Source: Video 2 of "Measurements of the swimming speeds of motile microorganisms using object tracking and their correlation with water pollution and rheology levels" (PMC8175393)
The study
The authors film free-swimming Paramecium aurelia, a single-celled ciliate, in small water samples, follow each cell with an object-tracking program (Kalman filter), and calculate swimming speed in media of different viscosity or with added pollutants.

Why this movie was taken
It belongs to the viscosity part. Cells were put in lettuce-infusion medium with methylcellulose (MC), which changes the viscosity; the solutions prepared were 0.01, 0.025, 0.05, 0.1, 0.25 and 0.5% w/v, with plain medium as control. Which of these appear, and whether in sequence or side by side, is not known beforehand; rely on labels in the frames. Imaging is by inverted light microscope, 5x objective, without a described fluorescent marker. Cells swim in an open PDMS well of 1.3 x 1.1 x 1 mm. Original recordings were 15 frames/s for 3 min; the playback speed and any cutting here are not stated. The movie opens and closes with text cards. Any coloured boxes, numbers or lines would probably be tracking overlays.

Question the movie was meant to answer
How do Paramecium cells move in media with different MC concentrations, and does their movement differ between them?

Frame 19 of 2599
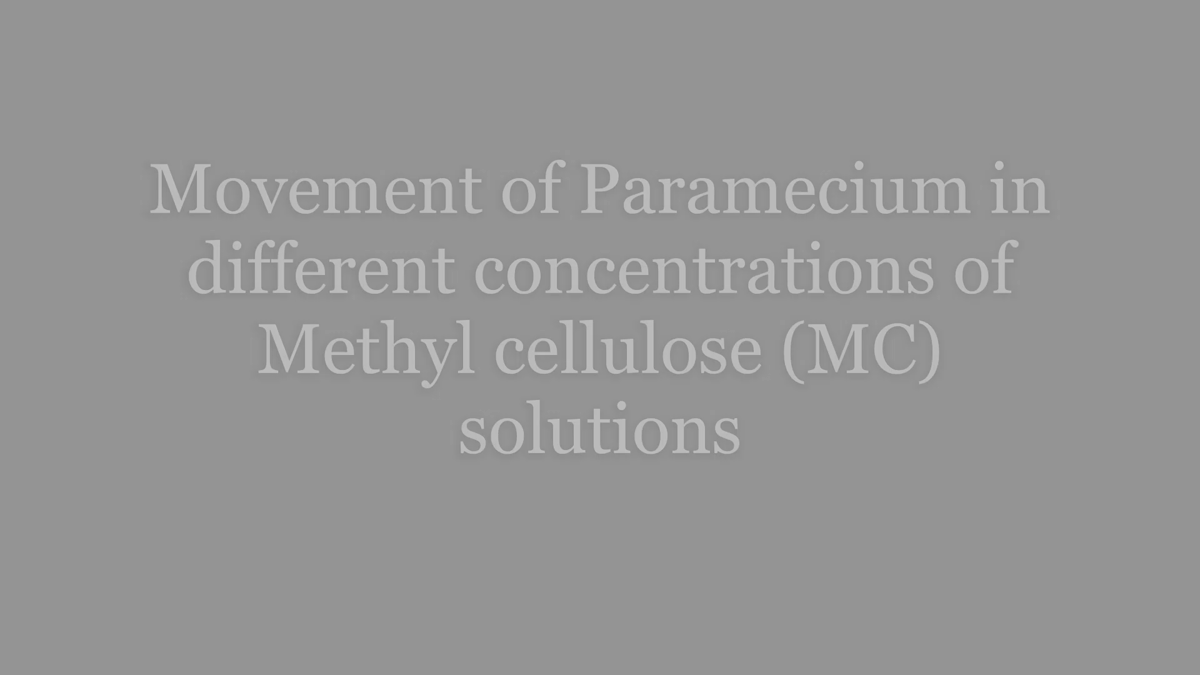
The system is Paramecium aurelia, a single-celled ciliate, usually somewhat over 100 µm long, that swims with thousands of cilia covering its cortex. From other work, dynein motors slide the microtubules of each cilium to produce a fast power stroke and a bent recovery stroke; neighbouring cilia beat slightly out of phase, forming metachronal waves that push the cell forward along a left-handed helix. At this size viscosity overwhelms inertia, so a cell stops almost at once when its cilia stop, and speed reflects the balance between ciliary thrust and drag. Membrane voltage does the steering: when the front end hits an obstacle, calcium enters through channels in the ciliary membrane, the beat reverses, and the cell backs up and turns before going forward again.

Methylcellulose, a long-chain polymer, thickens the medium, loading both the body and each beating cilium. The experiment asks how far the ciliary motors can sustain swimming against that load; slower beating and slower travel are the likely outcome, though dilute polymer may have little effect.

No cell is visible yet: the frame carries only the title, naming Paramecium movement in different MC concentrations, so the swimming state and the baseline speed remain unknown.

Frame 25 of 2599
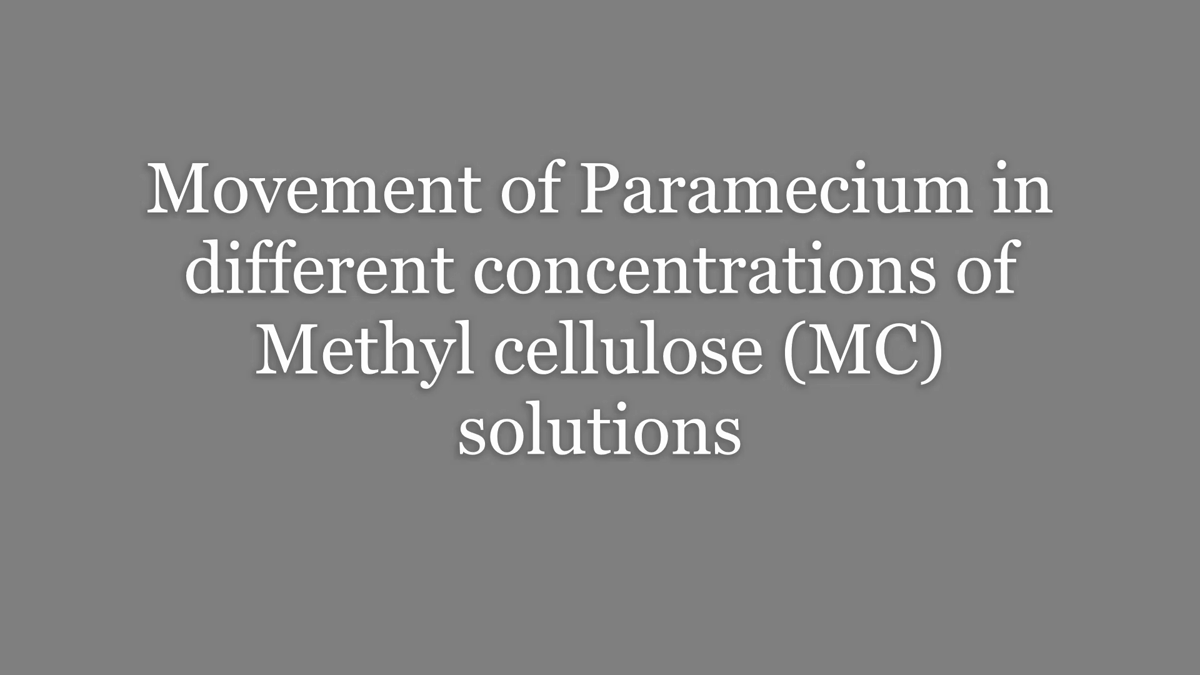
No Paramecium has come into view yet. The movie is still on its title card, which has only become easier to read, so this interval says nothing about ciliary beating, swimming speed or the cells' response to methylcellulose.

The card promises a comparison between concentrations, and two outcomes would be worth telling apart once cells appear. If the ciliary motors worked at constant power, swimming speed should fall roughly with the square root of viscosity; if they kept up a constant thrust, speed should fall in direct proportion to it. A speed that hardly changes in dilute polymer would suggest either that the added load is small or that the cilia compensate. Which of these holds for these cells is still open, and a plain-medium control, if shown, will be the reference.

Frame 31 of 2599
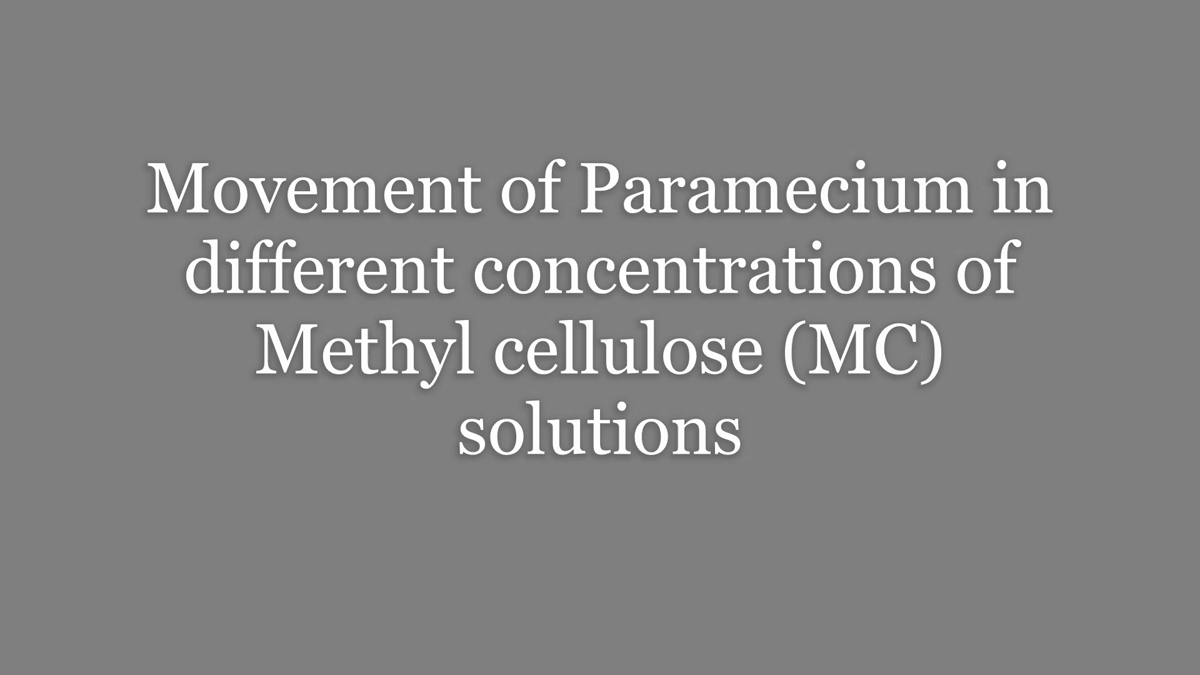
The Paramecium cells are still out of view: the title card is unchanged over this interval, so nothing can yet be read about their ciliary beating, swimming speed or response to methylcellulose. The baseline in plain medium and the concentrations to be compared also remain unknown.

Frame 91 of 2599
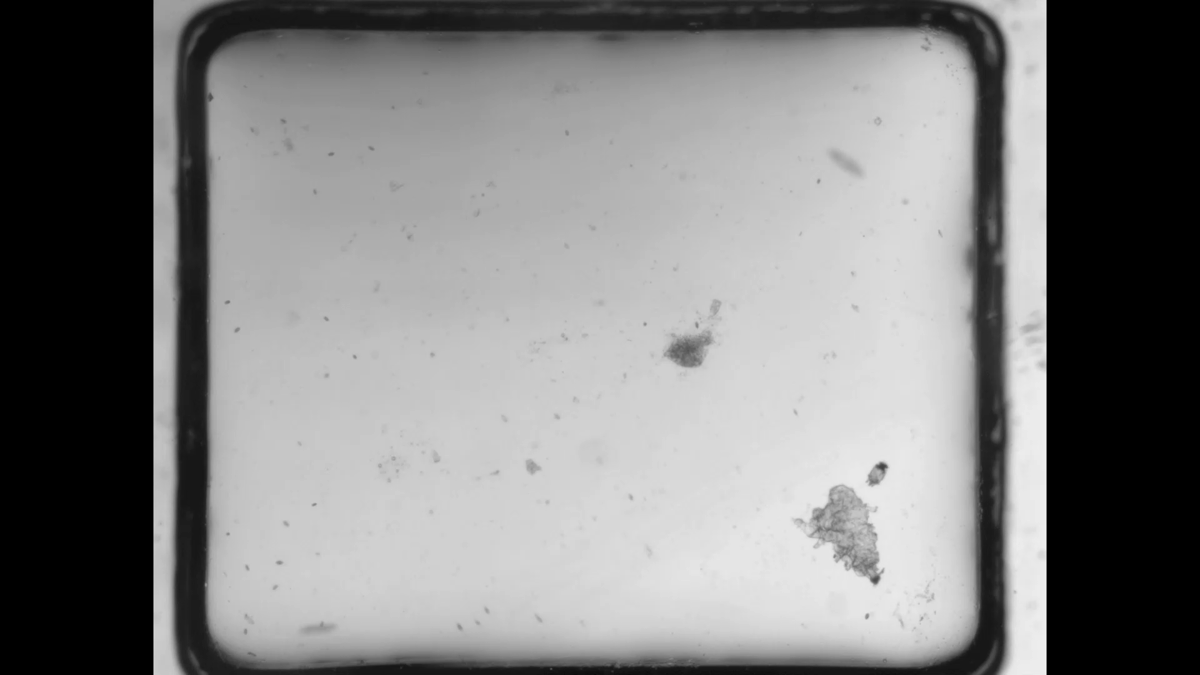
The Paramecium cells are now probably in view: two smooth, elongated bodies lie in the well, one in open fluid toward an upper corner and the other close to the lower wall and nearly parallel to it. Both look blurred, as expected if they are swimming above or below the focal plane in a well 1 mm deep. Scaled to the well, each is only about 60 to 80 µm long, shorter than the usual length given earlier; tilt out of the plane could foreshorten them, or these cells may be small.

The sharper, ragged clumps and scattered specks are probably lettuce-infusion debris and perhaps bacterial aggregates, the food these ciliates graze on, settled in the focal plane.

A single view of the well cannot show swimming direction, speed or ciliary beating. Nor does any label give the methylcellulose concentration, so this cannot yet be taken as the control. The cell beside the wall may be following it or about to turn; later positions should decide.

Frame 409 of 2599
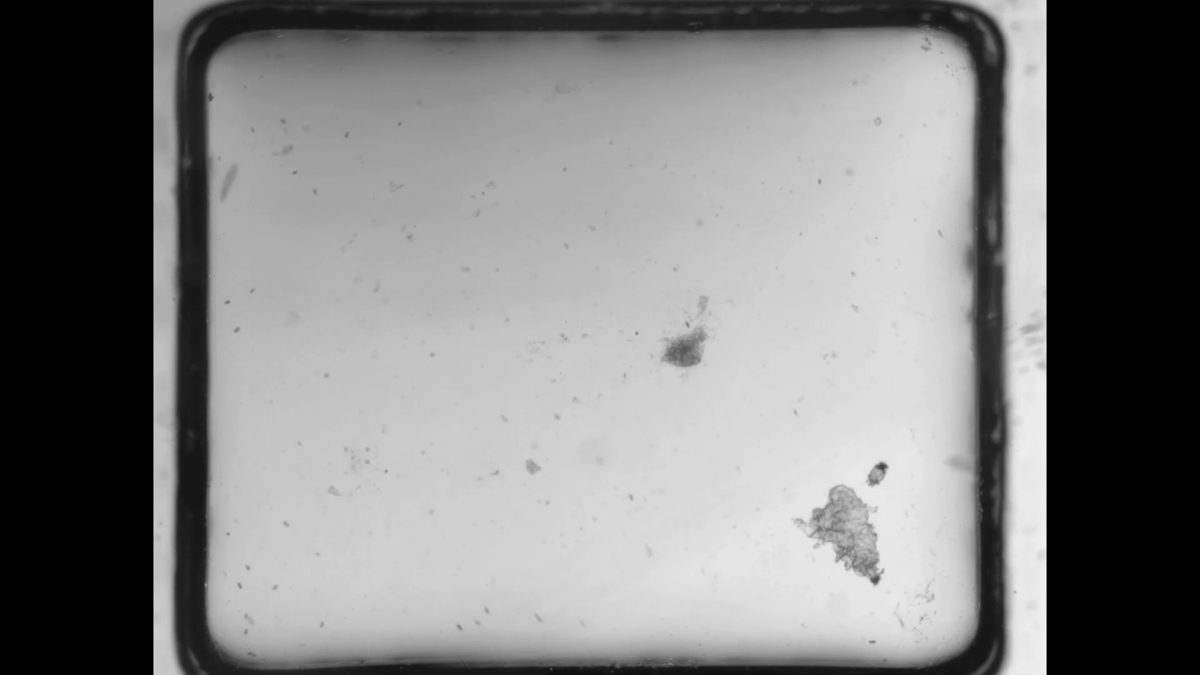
Both bodies are confirmed as living Paramecium: their cilia carry them along different, curving paths at several µm per movie frame, so bulk flow cannot account for their travel. The medium is labelled 0.01% methylcellulose, the weakest solution prepared.

The upper cell first turns sharply in open fluid: it becomes short and dark, as in a nearly end-on view, and within about 20 frames its course swings from along the well to straight at the top wall. Such a turn without contact looks more like active steering, perhaps a weak avoiding reaction, than deflection; brief depolarization can turn a cell without backing (PMC9946239). It then glides along the top wall, as ciliates do when cilia touching a surface stall (PMC6284593), crosses the well and swings nearly parallel to the opposite side wall. The other cell follows the lower wall, leaves it past the debris and reaches the near side wall.

No backing is visible, so the turns at walls may be passive. The upper cell's projected path is about 1.2 mm, roughly 4 µm per frame, so the cilia manage this small load; uncertain playback precludes a true speed, and no plain-medium control has appeared.

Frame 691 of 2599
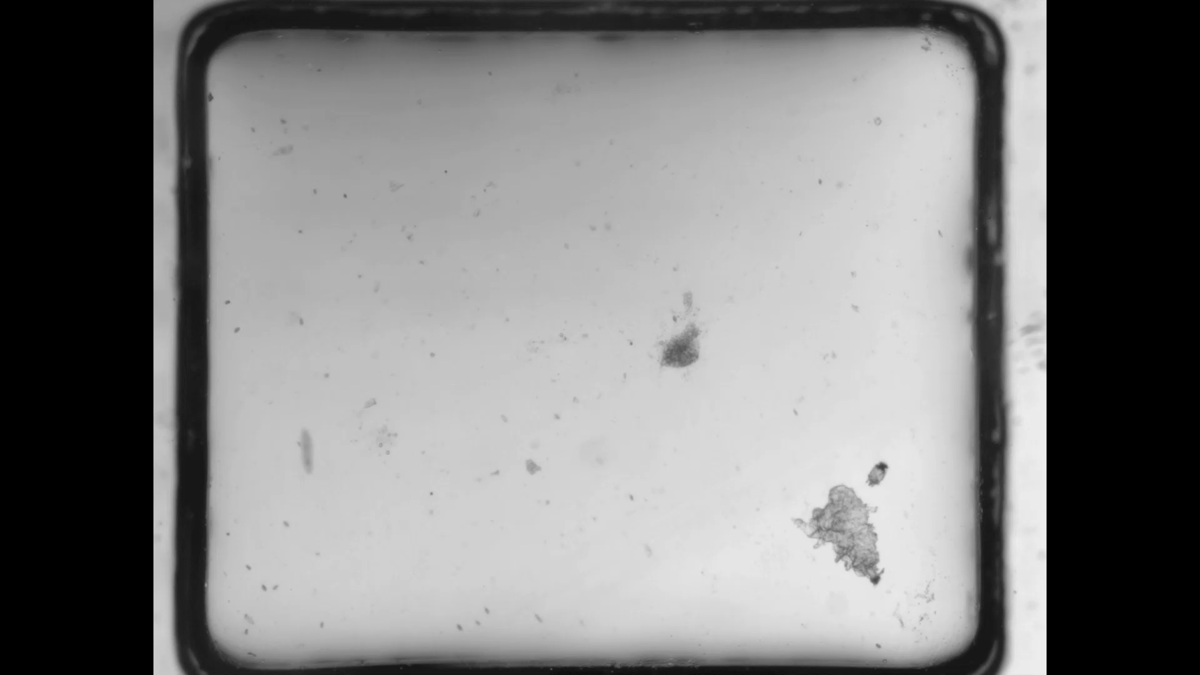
The two Paramecium mostly linger near opposite side walls, turning repeatedly and moving in depth, before one leaves on a straighter run. The cell by the far wall heads down along it, then probably backs: within about ten frames its trailing end shifts outward and its centre retreats by roughly 30 µm, and the body pivots. This is the sequence of an avoiding reaction, in which calcium entry reverses the cilia, although reversed beating itself is unresolved. For some 180 frames it then tumbles in place, its axis swinging widely and repeatedly becoming short and dark, an end-on view. It finally swims away down the well at about 6.5 µm per frame, several times its net progress while tumbling.

The other cell turns at its wall, comes into sharp focus and swims out until its leading end touches a small debris piece. It pivots there through roughly 125° in about 30 frames without clear backing, then swims back to the wall lower down and fades from focus. Contact-evoked turning is the simplest reading.

In sharp focus both cells are about 70 to 75 µm long, so small size now seems likelier than tilt. With steering and depth travel mixed in, projected displacement underestimates true swimming speed.

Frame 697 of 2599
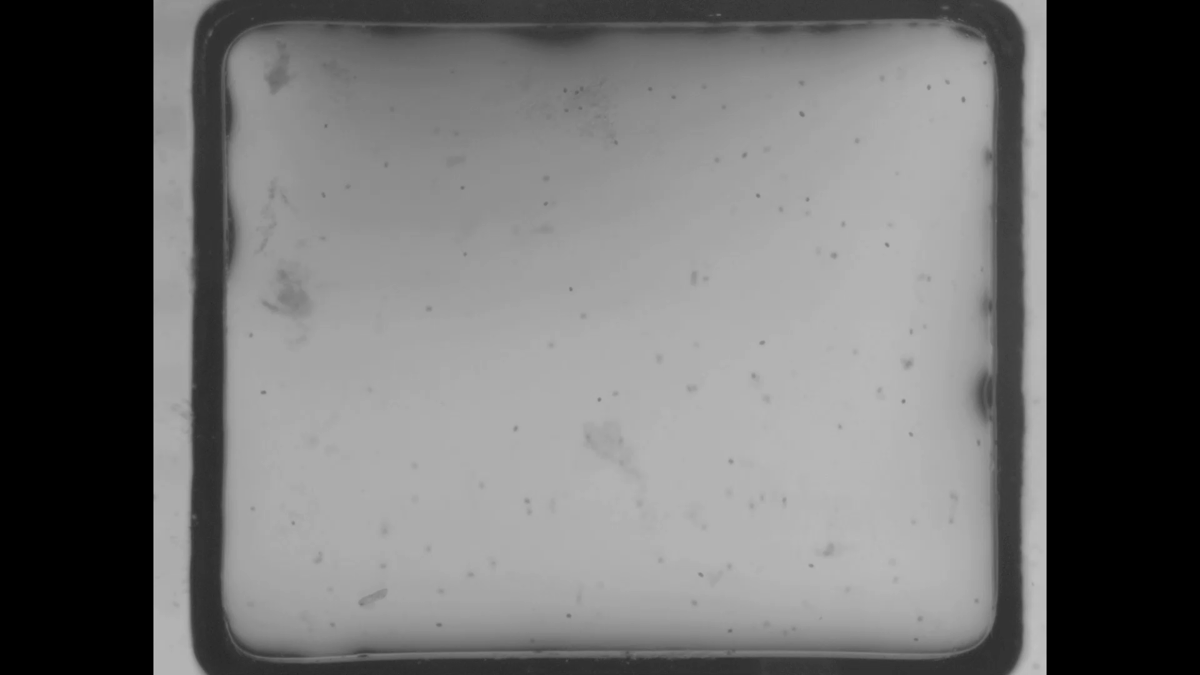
A different sample now fills the view: the well wall, debris and specks have all changed at once, so the disappearance of the two earlier Paramecium is a cut between recordings, not a response of the cells. The cells here probably face another methylcellulose load, but no concentration is labelled yet.

The best candidate for a Paramecium is a small, elongated, fairly straight-sided body near the lower wall, about 45 to 50 µm long if the well has the same dimensions. That is short even beside the earlier cells, so a tilted cell or a debris fragment is also possible; self-propelled movement would decide it. The ragged patches look more like lettuce debris, and the dark bulges on the side walls cannot be assigned to cells.

Because different individuals are probably being compared, any change in speed could reflect cell size or physiological state as well as viscous load on the cilia.

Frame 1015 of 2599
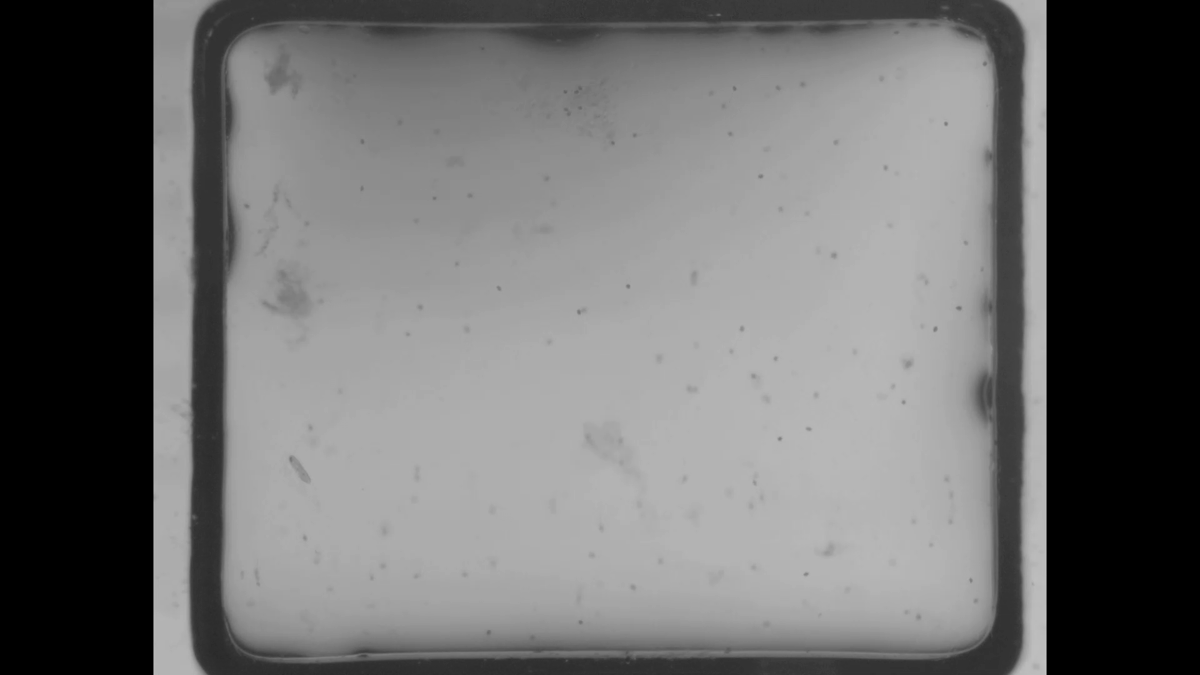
The candidate near the lower wall is confirmed as a living Paramecium, now labelled as swimming in 0.05% methylcellulose. Its cilia carry it up the well and around one clockwise loop roughly 200 µm across, in about 190 movie frames, while the debris patches stay put. Its long axis keeps following the path with no backing, so this is steady turning rather than reversal and reorientation. Its pace varies, from about 3 µm per frame on much of the loop to about half that while climbing early on and again at the end.

The cell keeps a similar apparent length and focus, suggesting a nearly constant depth. Ciliates are known to circle near surfaces, where drag on a rotating body becomes uneven, so the well floor or the fluid surface may be bending its path. A lasting asymmetry in ciliary beating could do the same; neither need be an effect of methylcellulose. Net displacement would badly understate its speed.

A second, blurred slender body turns and moves from open fluid into the upper-corner debris, where it can no longer be separated from the clump, and begins to emerge lower down late in the interval. It could be another, slow Paramecium out of focus, or a loose ragged flake. Many small specks also change position while others stay still; some may be small swimmers or drifting particles.

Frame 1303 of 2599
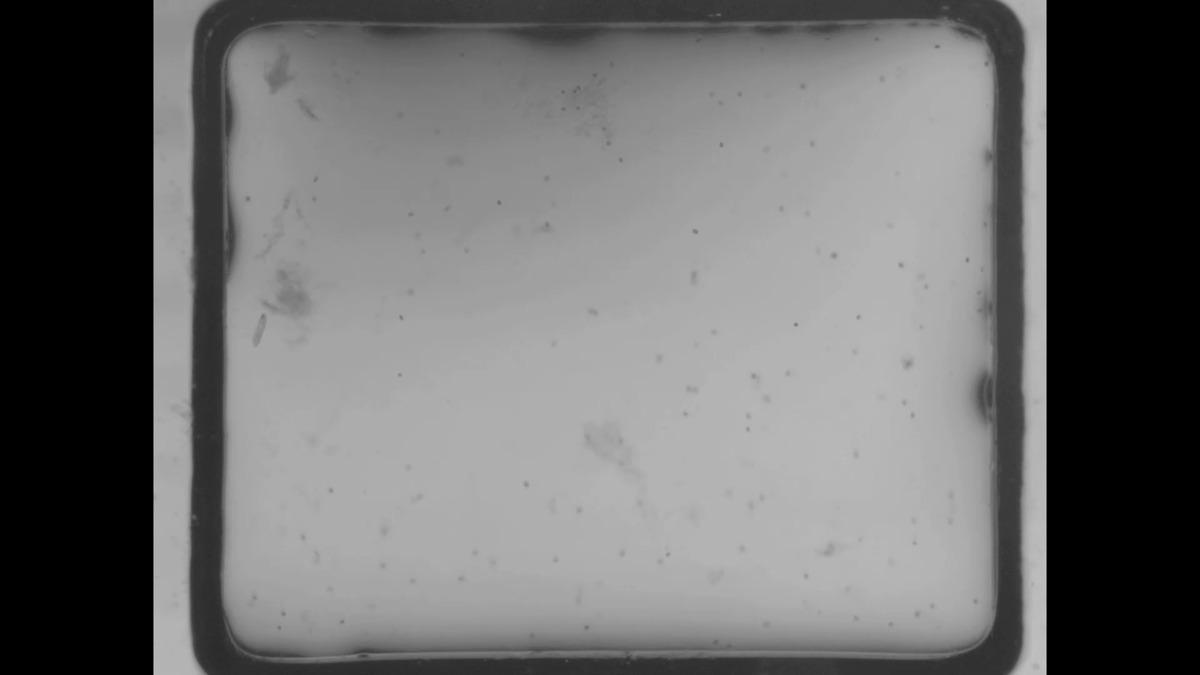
The Paramecium in 0.05% methylcellulose is still circling: its cilia carry it through a further clockwise lap, past the side wall, along the debris clump and back, again in about 190 movie frames. This lap is not the earlier one repeated: its centre has moved roughly 200 µm up the well and it is somewhat wider, about 230 µm, although the start of the next pass comes back within about 15 µm of this one. The turning rate therefore holds while position and speed change, and the long axis turns with the path, so persistent curvature near a surface or a lasting ciliary asymmetry fits better than repeated avoiding reactions. Close passes to wall and debris bring no visible backing.

Progress starts at less than half the later rate, then becomes nearly even at almost 4 µm per frame. The path shows no detour, so the cell did slow and recover; the medium has not changed, so viscosity alone would not cause this.

The second slender body slides out of the upper-corner debris, shifts by about 40 µm and slowly swings its axis by tens of degrees before settling. The clump keeps its outline afterwards, so the body was probably not torn from it. A slow or grazing Paramecium remains possible, but its ragged profile fits a loose flake as well.

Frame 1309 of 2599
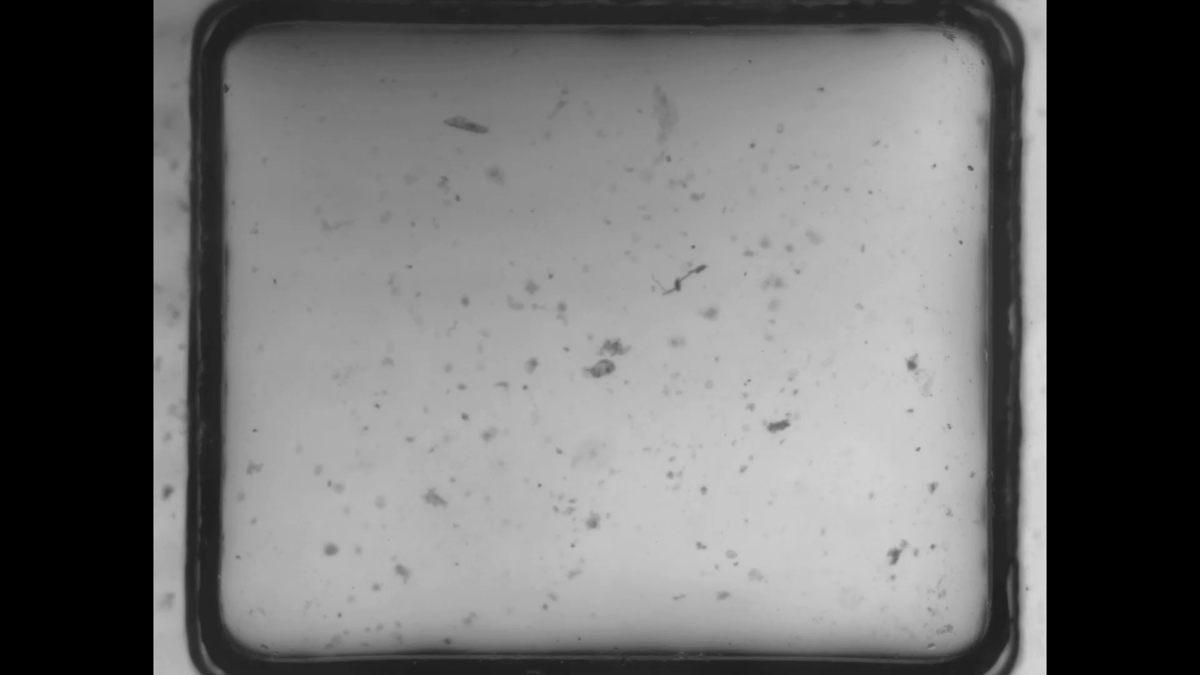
A different sample is now in view, and the likely Paramecium in it is pivoting almost on the spot. The well wall and debris change in a single frame, so the circling cell in 0.05% methylcellulose was cut away rather than altering its behaviour. The new candidate, a smooth spindle in open fluid about 75 to 80 µm long, swings its long axis roughly 20 to 25° over the next five frames, with almost no displacement of its centre, while nearby debris stays fixed.

That local rotation suggests its own cilia are turning it. Uneven beating along the body could do this, as in the turning phase of an avoiding reaction, but no backing is visible. A cell swimming partly in depth along its helix could also appear to swing in place.

No concentration is labelled yet, so the lack of travel cannot be blamed on viscous load. This cell is longer than the circling one, so individual size will complicate any speed comparison.

